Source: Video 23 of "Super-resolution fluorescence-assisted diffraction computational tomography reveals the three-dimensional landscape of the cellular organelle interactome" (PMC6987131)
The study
The authors combine label-free optical diffraction tomography (ODT), which maps refractive index in 3D, with super-resolution fluorescence imaging, and use it to follow organelles in living cells, mainly COS-7.

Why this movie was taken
It belongs to a set of long ODT recordings used to study how organelles behave around one another. It is a small cropped region of a living cell (COS-7 most likely; not stated for this clip), with no fluorescent label listed. Grey level is refractive-index difference (Δn, bar from -0.013 black to 0.027 white). In these ODT images the paper identifies the brightest round objects as lipid droplets, dim tubules as endoplasmic reticulum, and round vesicles darker than the cytosol as what it calls dark-vacuole bodies. Single panel, 50 frames, about 5 s apart; clock in min:s, 00:00 to 04:05. Scale bar 1 µm.

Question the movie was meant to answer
How do the organelles in this region move, and how are they positioned relative to one another over time?

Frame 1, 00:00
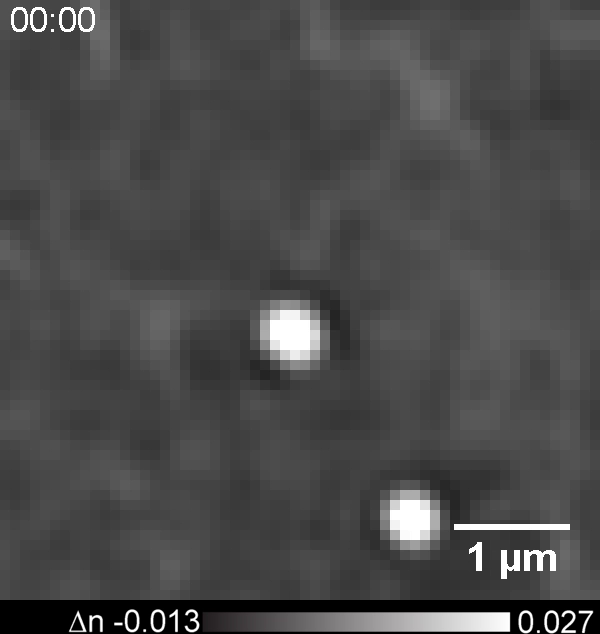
The cell stores neutral lipid in droplets: a core of triacylglycerol and sterol esters wrapped in a phospholipid monolayer, which refracts light far more strongly than the watery cytosol and so stands out without a label. Two such droplets lie here, each about half a micrometre across and roughly 1.9 µm apart centre to centre, so they are separate and not in contact.

In other cells, droplets form from the ER and often stay attached to it. They also touch mitochondria and other organelles to exchange lipid, and they move by jostling in the crowded cytoplasm, by being pulled along with the ER, or by motor-driven runs on microtubules. The recording asks which of these motions occur here and whether neighbours stay together.

Around the droplets, the cytoplasm holds a faint meshwork of slightly denser strands, probably ER tubules; a thicker one in the upper right could instead be a thin mitochondrion. One strand ends close to the upper droplet and may be an ER contact, though a single plane cannot prove attachment. No distinct dark-vacuole body is evident: the thin dark rims hugging the droplets could be reconstruction halos. One frame shows position only, so whether either droplet is tethered or travelling remains open.

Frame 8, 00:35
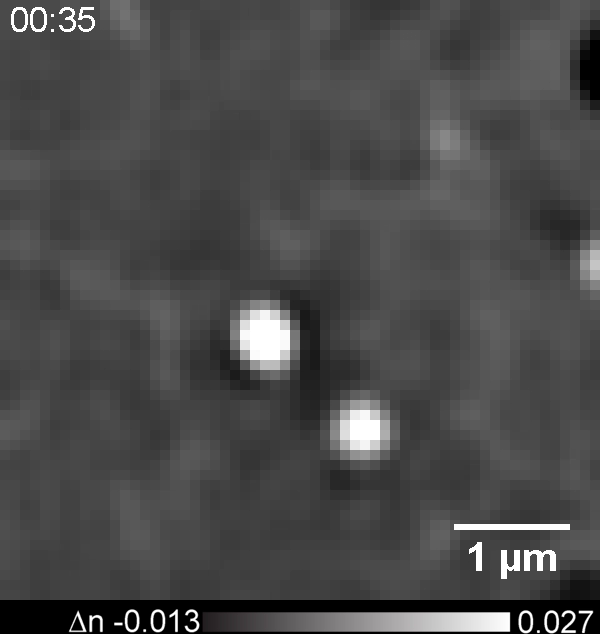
The lower droplet makes an abrupt run, while its larger neighbour drifts only about 0.2 µm. The mobile one creeps until 00:15, is smeared into an arc about 1 µm long at 00:20, then reappears compact at 00:25, a little over 0.8 µm from its 00:15 position and closer to its neighbour. The smear probably means it moved faster than one tomogram could be acquired. The arc's far end points away from where the droplet reappears, so it probably ran out and doubled back, and the net step understates its path. Such a burst, unlike the neighbour's drift, suggests microtubule motors or a pull from moving ER, though no track is visible.

The pair closes to about 1.0 µm centre to centre at 00:30 and eases back to 1.1–1.2 µm by 00:35, so no contact or fusion occurs.

The thicker strand I called ER or mitochondrion condenses into a spot that shuttles back and forth, so it is more likely a small droplet or vesicle blurred by motion. By 00:35, a strongly dark, low-index body, probably a dark-vacuole body, and another droplet-like particle have entered at the right edge.

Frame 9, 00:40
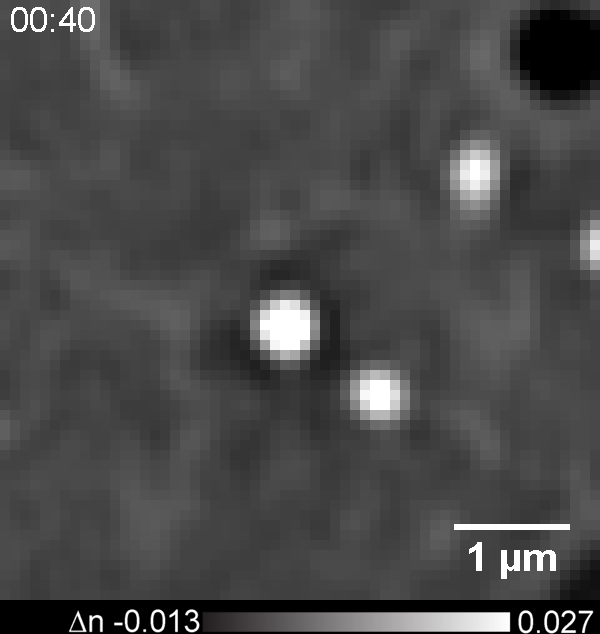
A dark-vacuole body moves into the region, advancing its leading edge about 0.5 µm in 5 s. It now shows as a round body roughly 0.8 µm across with a sharp edge and an index well below the cytosol, as expected for a vesicle with dilute, watery contents. That pace suggests motor-driven transport or a pull from neighbouring membrane, but one step cannot separate them.

Near it, the faint shuttling spot has probably become a bright particle, about 0.6 µm from its edge, which supports a small lipid droplet. Lipid storage could hardly raise its index so fast, so it more likely rose or sank into this plane or slowed enough to be resolved. It does not touch the vacuole body.

The original pair moves broadly the same way, the larger droplet by 0.2 µm and the smaller by 0.3 µm, closing to 1.0 µm without contact. The faint surrounding meshwork does not measurably shift with them, so a flow through the whole region is unlikely. A local pull shared by both is possible, though their unequal steps argue against a rigid link.

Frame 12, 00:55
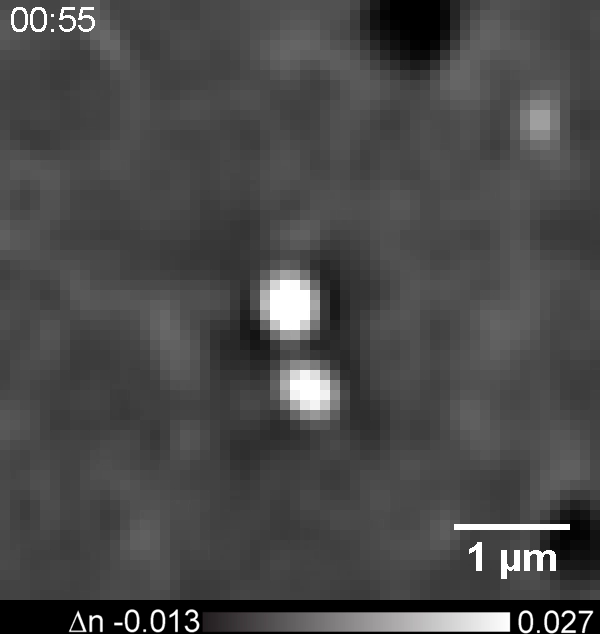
The smaller lipid droplet closes on its larger neighbour and then swings partway around it, staying a separate body. The centres stay about 1.0 µm apart until 00:45, then close to roughly 0.7 µm at 00:50, when their edges are in apparent contact. By 00:55 they sit about 0.75 µm apart with the small droplet further round its neighbour. Staying close while turning suggests a loose link, perhaps shared ER or a droplet–droplet contact, but crowding could do the same. Neither droplet enlarges, so nothing indicates fusion.

The dark-vacuole body keeps one heading, covering about 1.3 µm in 15 s in similar steps. This persistence favours directed transport, or a steady pull from membrane, over random jostling. The small particle moves the opposite way, so the two are not carried together; it dims by 00:50 and partly recovers, fitting movement through the focal plane rather than lipid loss. A second dark-vacuole body moves further in at the lower right, while the droplet at the right edge has left.

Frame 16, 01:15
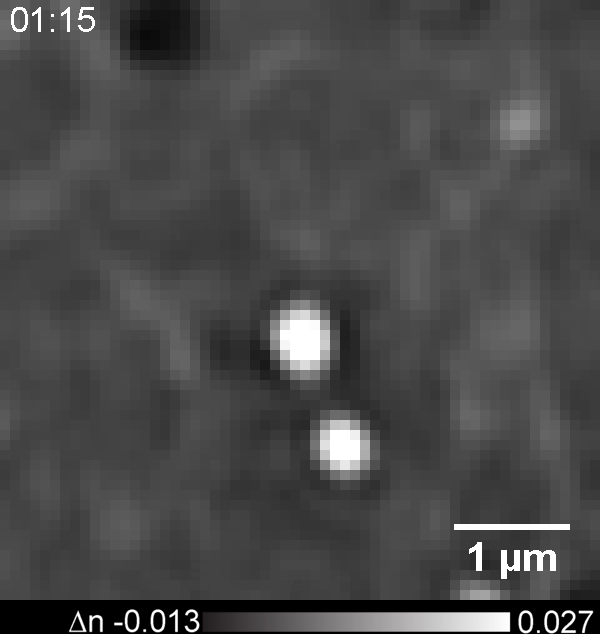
The two lipid droplets touch and separate again without fusing. They stay about 0.75–0.8 µm apart through 01:00, then close to roughly 0.5 µm at 01:05, when high index bridges them. Their edges may simply be too close to resolve there. By 01:10 they are about 1.15 µm apart, with the smaller droplet smeared as in its earlier burst and the larger one slightly drawn out too. By 01:15 both are compact, similar in size to before and 1.0 µm apart, and both have just shifted the same general way, the larger by 0.4 µm and the smaller by 0.2 µm. Any link is therefore loose and extensible. The surrounding meshwork does not shift with them, so a local membrane or motor pull is likelier than flow through the cytoplasm.

The first dark-vacuole body slows and slips mostly out of view by 01:05. A similar body appears about 1.5 µm further along its heading at 01:10. If it is the same one, its transport is stop-and-go rather than steady, but a second vesicle is possible. The small particle near the upper right only jitters and flickers, without a sustained run.

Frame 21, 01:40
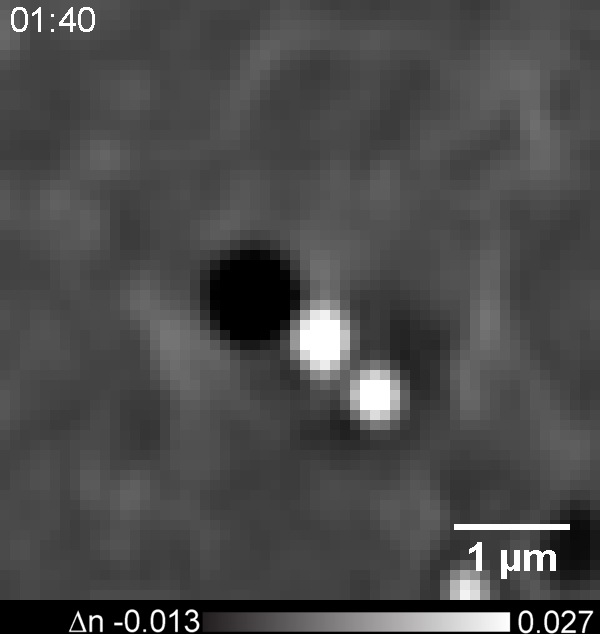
The dark-vacuole body moves in and docks against the larger lipid droplet, making a three-organelle row. It first advances about 0.5 µm per frame until 01:25, backs up 0.7 µm by 01:30, then runs about 2.3 µm in 10 s toward the pair. Fast runs with a reversal fit opposing kinesin and dynein motors on microtubules, though tugging by attached ER could also reverse it. If this is the earlier vesicle, its single heading was only one phase of back-and-forth transport.

The smaller droplet stretches its distance from the larger to about 1.5 µm at 01:30, then returns, reaching 0.7 µm by 01:40. As the vacuole body arrives, the larger droplet shifts about 0.2 µm away from it, as if nudged, while the smaller moves inward. A shared tether or membrane drawing all three together would explain this better than pushing alone, but is a guess. The vacuole body and larger droplet appear to touch without merging; one frame cannot show whether a true contact site has formed.

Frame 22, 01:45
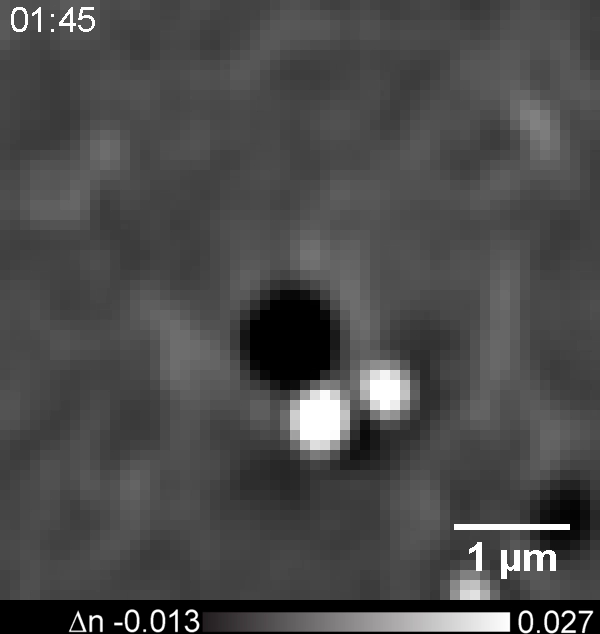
The dark-vacuole body and the larger lipid droplet stay pressed together as they move, so their contact has now lasted through real displacement. The vacuole body advances another 0.5 µm along its heading and the larger droplet shifts about 0.7 µm. Their centres nevertheless stay 0.7–0.75 µm apart, with edges touching and neither shape visibly deformed.

The smaller droplet moves only about 0.1 µm, and the row folds into a triangle as the larger droplet swings around it, remaining about 0.65 µm away. The larger droplet, usually the steadier of the two, is now the one that moves most. It slides out sideways rather than along the vacuole body's heading, as it would if squeezed between an advancing vesicle and a nearly stationary droplet. A flexible tether or shared ER could instead hold the cluster together while it pivots. Two successive frames favour persistent contact over a glancing encounter, but they cannot separate adhesion from continued pushing.

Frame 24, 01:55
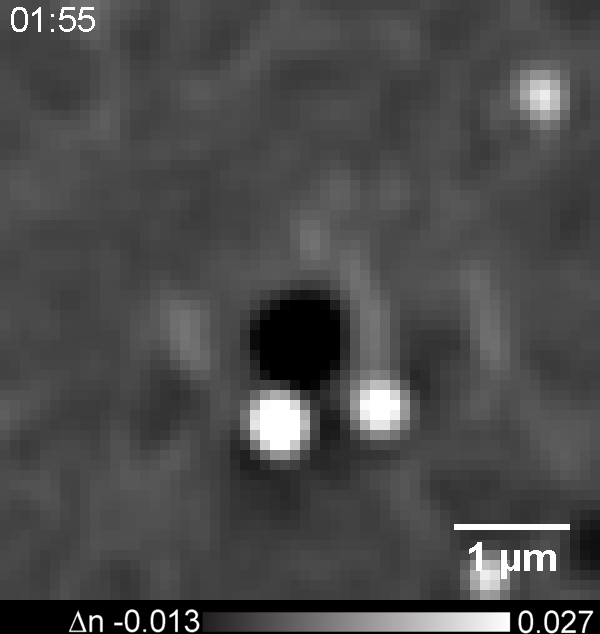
The dark-vacuole body stalls, yet the larger lipid droplet stays against it and slides along its surface. That weakens the continued-pushing explanation and favours adhesion or a tether, although crowding could also hold them. The vacuole body shifts only about 0.1 µm in 10 s, while the droplet moves nearly 0.35 µm, mostly before 01:50. Their centres remain just over 0.7 µm apart, the docking distance, as the contact point turns roughly 30° around the vacuole body, so any link must be mobile or flexible.

The smaller droplet does not follow. The droplets separate from about 0.65 to 0.95 µm, then settle near 0.9 µm, showing that the vacuole–droplet association outlasts the droplet pair's close approach. A faint strand, probably an ER tubule, runs beside the vacuole body and meets the smaller droplet at 01:50 and 01:55, even as the droplet shifts slightly. An ER attachment could therefore restrain it, though overlap in depth remains possible. Neither droplet visibly changes size, so nothing suggests fusion or uptake.

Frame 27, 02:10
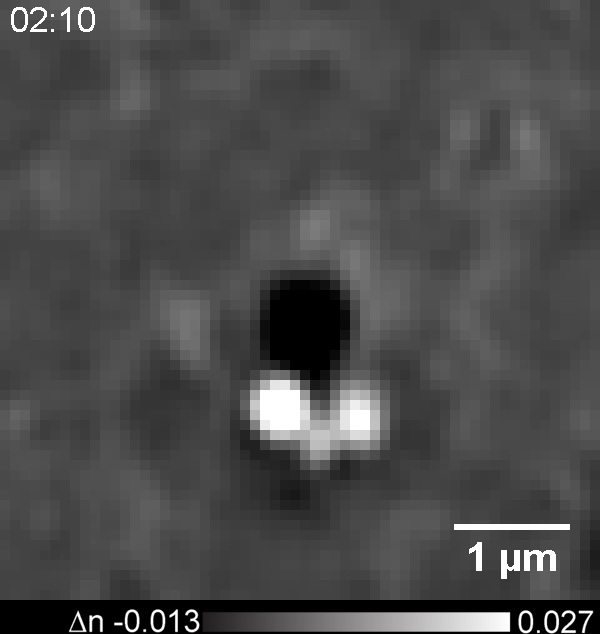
A third lipid-rich particle joins the cluster at 02:05 and is still there at 02:10, lodged in the notch between the two droplets, about 0.4 µm from each. It is dimmer than either, so probably smaller or partly out of plane. A similar droplet at the lower edge disappears just as this one arrives. If they are the same, it ran about 1.7 µm in 5 s, plausible for motor transport, but entry from another depth is equally possible. High index bridges the three, yet the original droplets stay distinct, so fusion is not indicated.

The dark-vacuole body and larger droplet shift together by about 0.2 µm at 02:00, then move back and slightly beyond, their centres still just over 0.7 µm apart. Their association has thus lasted 30 s, strengthening the case for adhesion or a tether. The smaller droplet parts to 1.0 µm, then returns to 0.7 µm as the suspected ER strand fades beside it. Any restraint by that strand was therefore temporary. The vacuole body's taper toward the droplets could be deformation or their halos.

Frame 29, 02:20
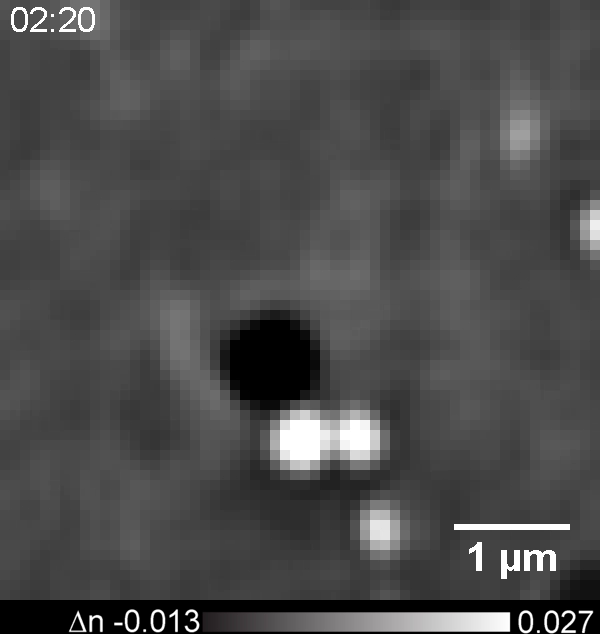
The third lipid particle leaves the cluster while the dark-vacuole body and larger droplet stay together, so visiting particles can come and go without breaking up that pair. By 02:15 a particle, probably the same one, is about 0.8 µm away and slightly elongated, as if still moving. By 02:20 it is compact and brighter, so its earlier dimness was probably motion or focus, and there is no sign that it fused.

The vacuole body then advances about 0.4 µm from 02:15 to 02:20 and the larger droplet follows by 0.3 µm. Their centres stay near 0.7 µm apart, but the contact point has swung 35–40° since 02:10, back the way it came, undoing the turn made after docking. Forty seconds of association through this motion favours a mobile tether or sliding adhesion. The smaller droplet pairs more tightly, at about 0.5 µm, yet remains distinct.

The vacuole body is round again, so its taper was transient or a halo effect. A faint strand, possibly ER, was already beside its far flank, and the vacuole body now lies closer to it, which does not prove attachment.

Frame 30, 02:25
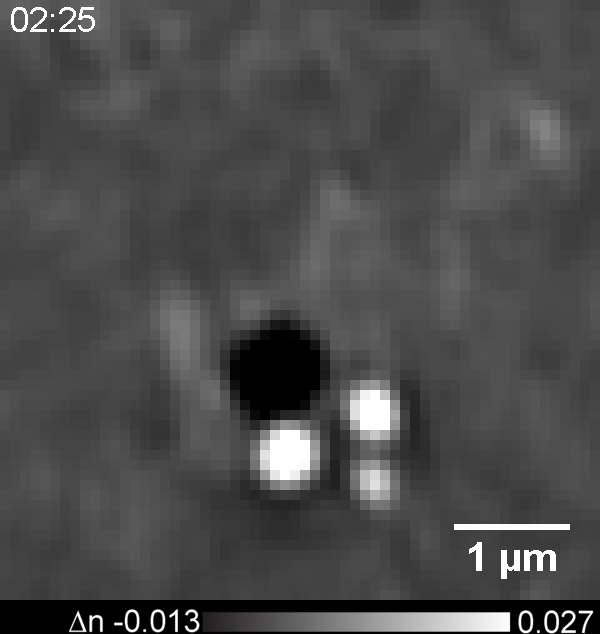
The two lipid droplets come apart again, while the larger one keeps its place against the dark-vacuole body. The smaller droplet moves about 0.27 µm and the larger about 0.2 µm in nearly opposite directions, widening their spacing from 0.5 to about 0.85 µm with clear cytosol between them. The high-index bridge at 02:20 was therefore close apposition, not fusion. Opposed steps also rule out shared flow as the sole driver here; separate motor or ER pulls, or random jostling, are possible.

The vacuole body barely moves, about 0.1 µm, yet the larger droplet turns about 15° around it at an unchanged spacing of about 0.7 µm. This reverses the swing of the previous step, so the contact rocks to and fro rather than rolling one way. The smaller droplet nears the vacuole body but leaves a gap of about 0.25 µm.

The third particle moves back about 0.4 µm toward the cluster, reaching just over 0.6 µm from the smaller droplet, so its departure was only partial. It is dimmer again, probably from a focus change or motion. The possible ER strand persists along the vacuole body's flank.

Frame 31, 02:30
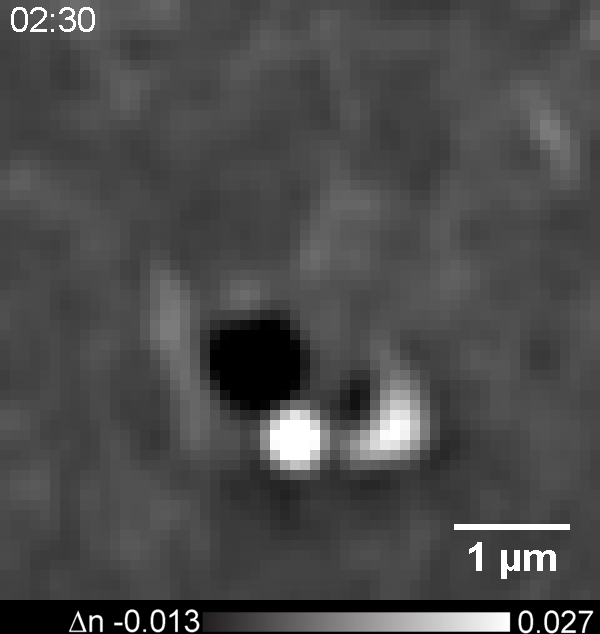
The smaller lipid droplet, the third particle, or both are moving too fast to resolve, while the larger droplet beside them stays compact, so the burst is local rather than cytoplasm-wide. The two bodies seen at 02:25 are replaced by one curved, high-index arc about 1 µm long. It resembles the smear at 00:20, so one droplet on a curved path, or two overlapping, is likelier than fusion. A motor or moving ER could drive it. The dark notch inside the arc is probably a reconstruction effect of this motion, though a small low-index vesicle is possible.

The dark-vacuole body shifts 0.2 µm away from the arc and the larger droplet moves 0.15 µm in a different direction. Their centres still stay just over 0.7 µm apart as the contact swings about 20°, again reversing the previous step. Swings that keep changing sign fit a pivoting tether rather than steady rolling. The possible ER strand shifts slightly the same way as the vacuole body, but less far, so it may be attached or pushed aside.

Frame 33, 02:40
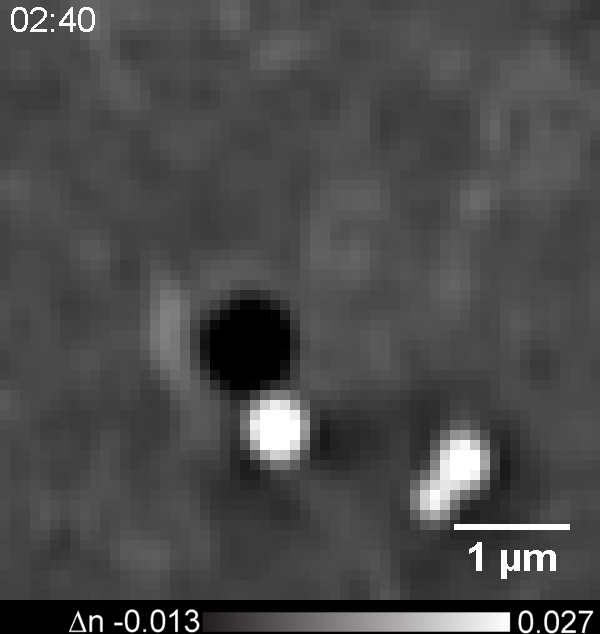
The smaller lipid droplet and the third particle leave the cluster together, while the larger droplet stays on the dark-vacuole body. By 02:35 the arc has resolved into a bright body with a dimmer one about 0.35 µm away, most likely these two. The brighter one lies about 0.75 µm from the arc's brightest part and 1.6 µm from the larger droplet. Two bodies emerging argues against fusion and makes an arc of two overlapping moving particles more likely. A shared motor-driven or ER-pulled run could move both. The run then stops: by 02:40 the doublet shifts only about 0.1 µm, but turns about 25° with its spacing nearly kept, as loosely attached partners would.

The vacuole body and larger droplet hardly move until 02:35, then shift together by about 0.2 µm, still 0.75 µm apart. One minute of association, outlasting the others' departure, strengthens the case for a specific tether over crowding. The dark notch has gone, as expected of a motion artefact, though a vesicle leaving focus remains possible.

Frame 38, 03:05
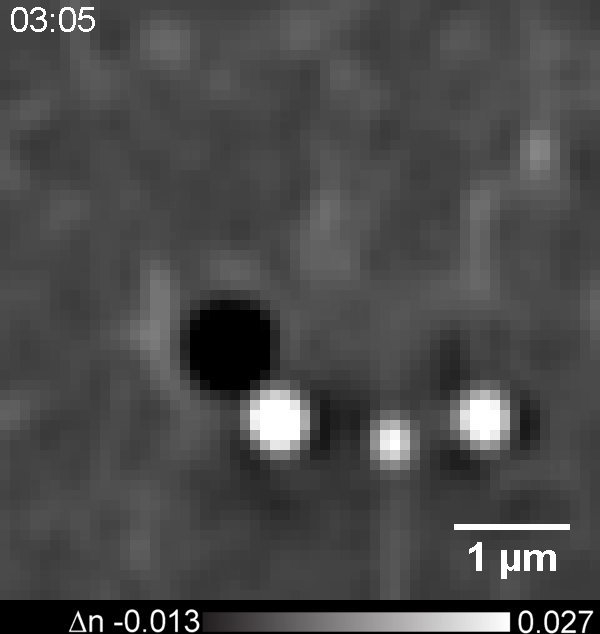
The third lipid particle breaks away from the smaller droplet, showing that their pairing is reversible, while the dark-vacuole body and larger droplet remain together. The doublet swings about 50° by 02:45, then holds at about 0.4 µm centre to centre through 02:55. By 03:00 the third particle has jumped roughly 0.55 µm toward the larger droplet, dim and elongated as if moving or out of focus, then retreats 0.35 µm by 03:05. The smaller droplet barely shifts during the split, so shared flow cannot explain it; a separate motor step or ER pull is likelier. A faint strand, possibly an ER tubule, lines up with the particle again at 03:05, but overlap cannot be excluded.

The vacuole body drifts about 0.2 µm while the larger droplet pivots about 15° around it at nearly constant spacing. Eighty-five seconds of association further favours a flexible tether, and the possible ER strand still follows the vacuole body's other flank.

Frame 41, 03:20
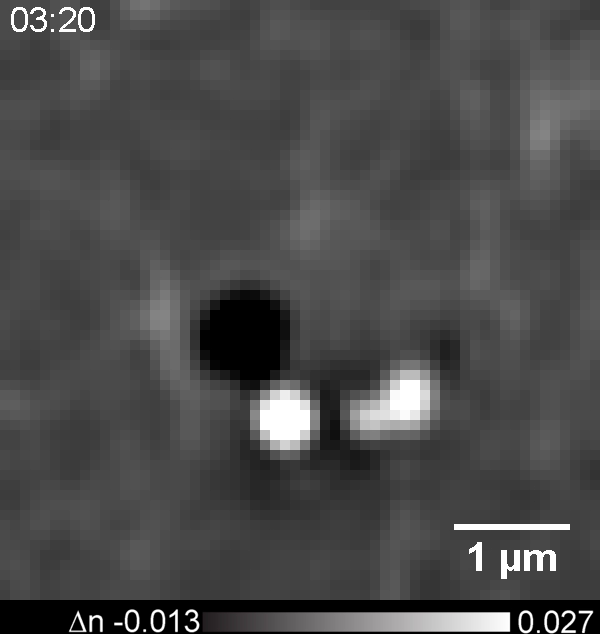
The smaller lipid droplet rejoins the third particle in one fast step: it jumps about 0.6 µm by 03:10, then barely moves, while the particle it approaches hardly shifts. Their spacing drops from about 0.8 µm back to 0.4 µm, the same as before they parted. The particle had moved first and the droplet followed, so a stretchable link, such as shared ER, may have connected them throughout, and my "breaks away" was too strong. Separate motor runs along the same track would also fit.

From 03:10 to 03:20 the pair pivots about 25°, bringing the third particle to roughly 0.7 µm from the larger droplet. It looks dimmer and blurrier, probably from motion or focus, and both bodies remain distinguishable, so fusion is not indicated. It has also stepped off line from the faint strand, weakening the case for attachment there.

The dark-vacuole body and larger droplet remain associated after 100 s, pivoting slightly with spacing near 0.8 µm.

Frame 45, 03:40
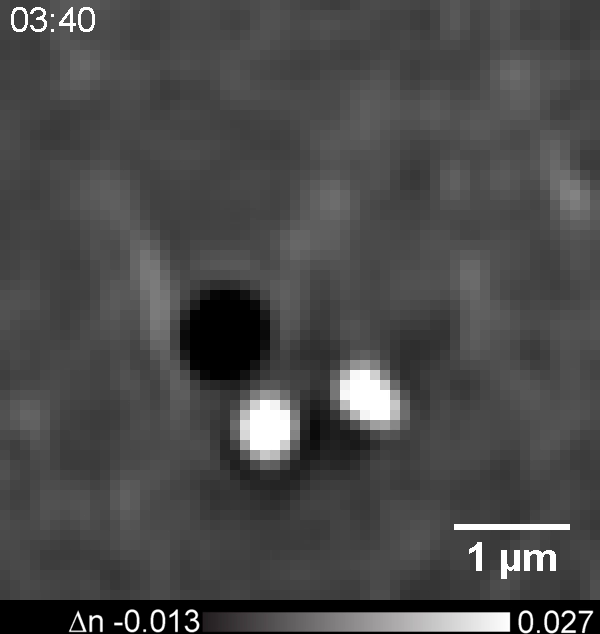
The smaller lipid droplet and third particle pivot as a pair until they can no longer be told apart. At 03:25 the dim partner swings about 55° around the brighter droplet, then back about 20° by 03:30, still 0.4 µm away. By 03:35 only one compact, bright body remains, about 0.8 µm from the larger droplet. By 03:40 it is elongated along a new diagonal. Fusion is possible, but a merged droplet would normally round up, so the returning elongation fits better with two particles stacked partly in depth, still turning. Motion blur or departure of the dim particle from the plane could also explain it.

The dark-vacuole body and larger droplet remain associated after two minutes, though their spacing widens from about 0.77 to 0.9 µm at 03:40 as both shift roughly 0.15 µm in somewhat different directions. That slackening fits a stretchable tether better than rigid adhesion, or may be the start of separation. The possible ER strand still runs along the vacuole body's other flank.

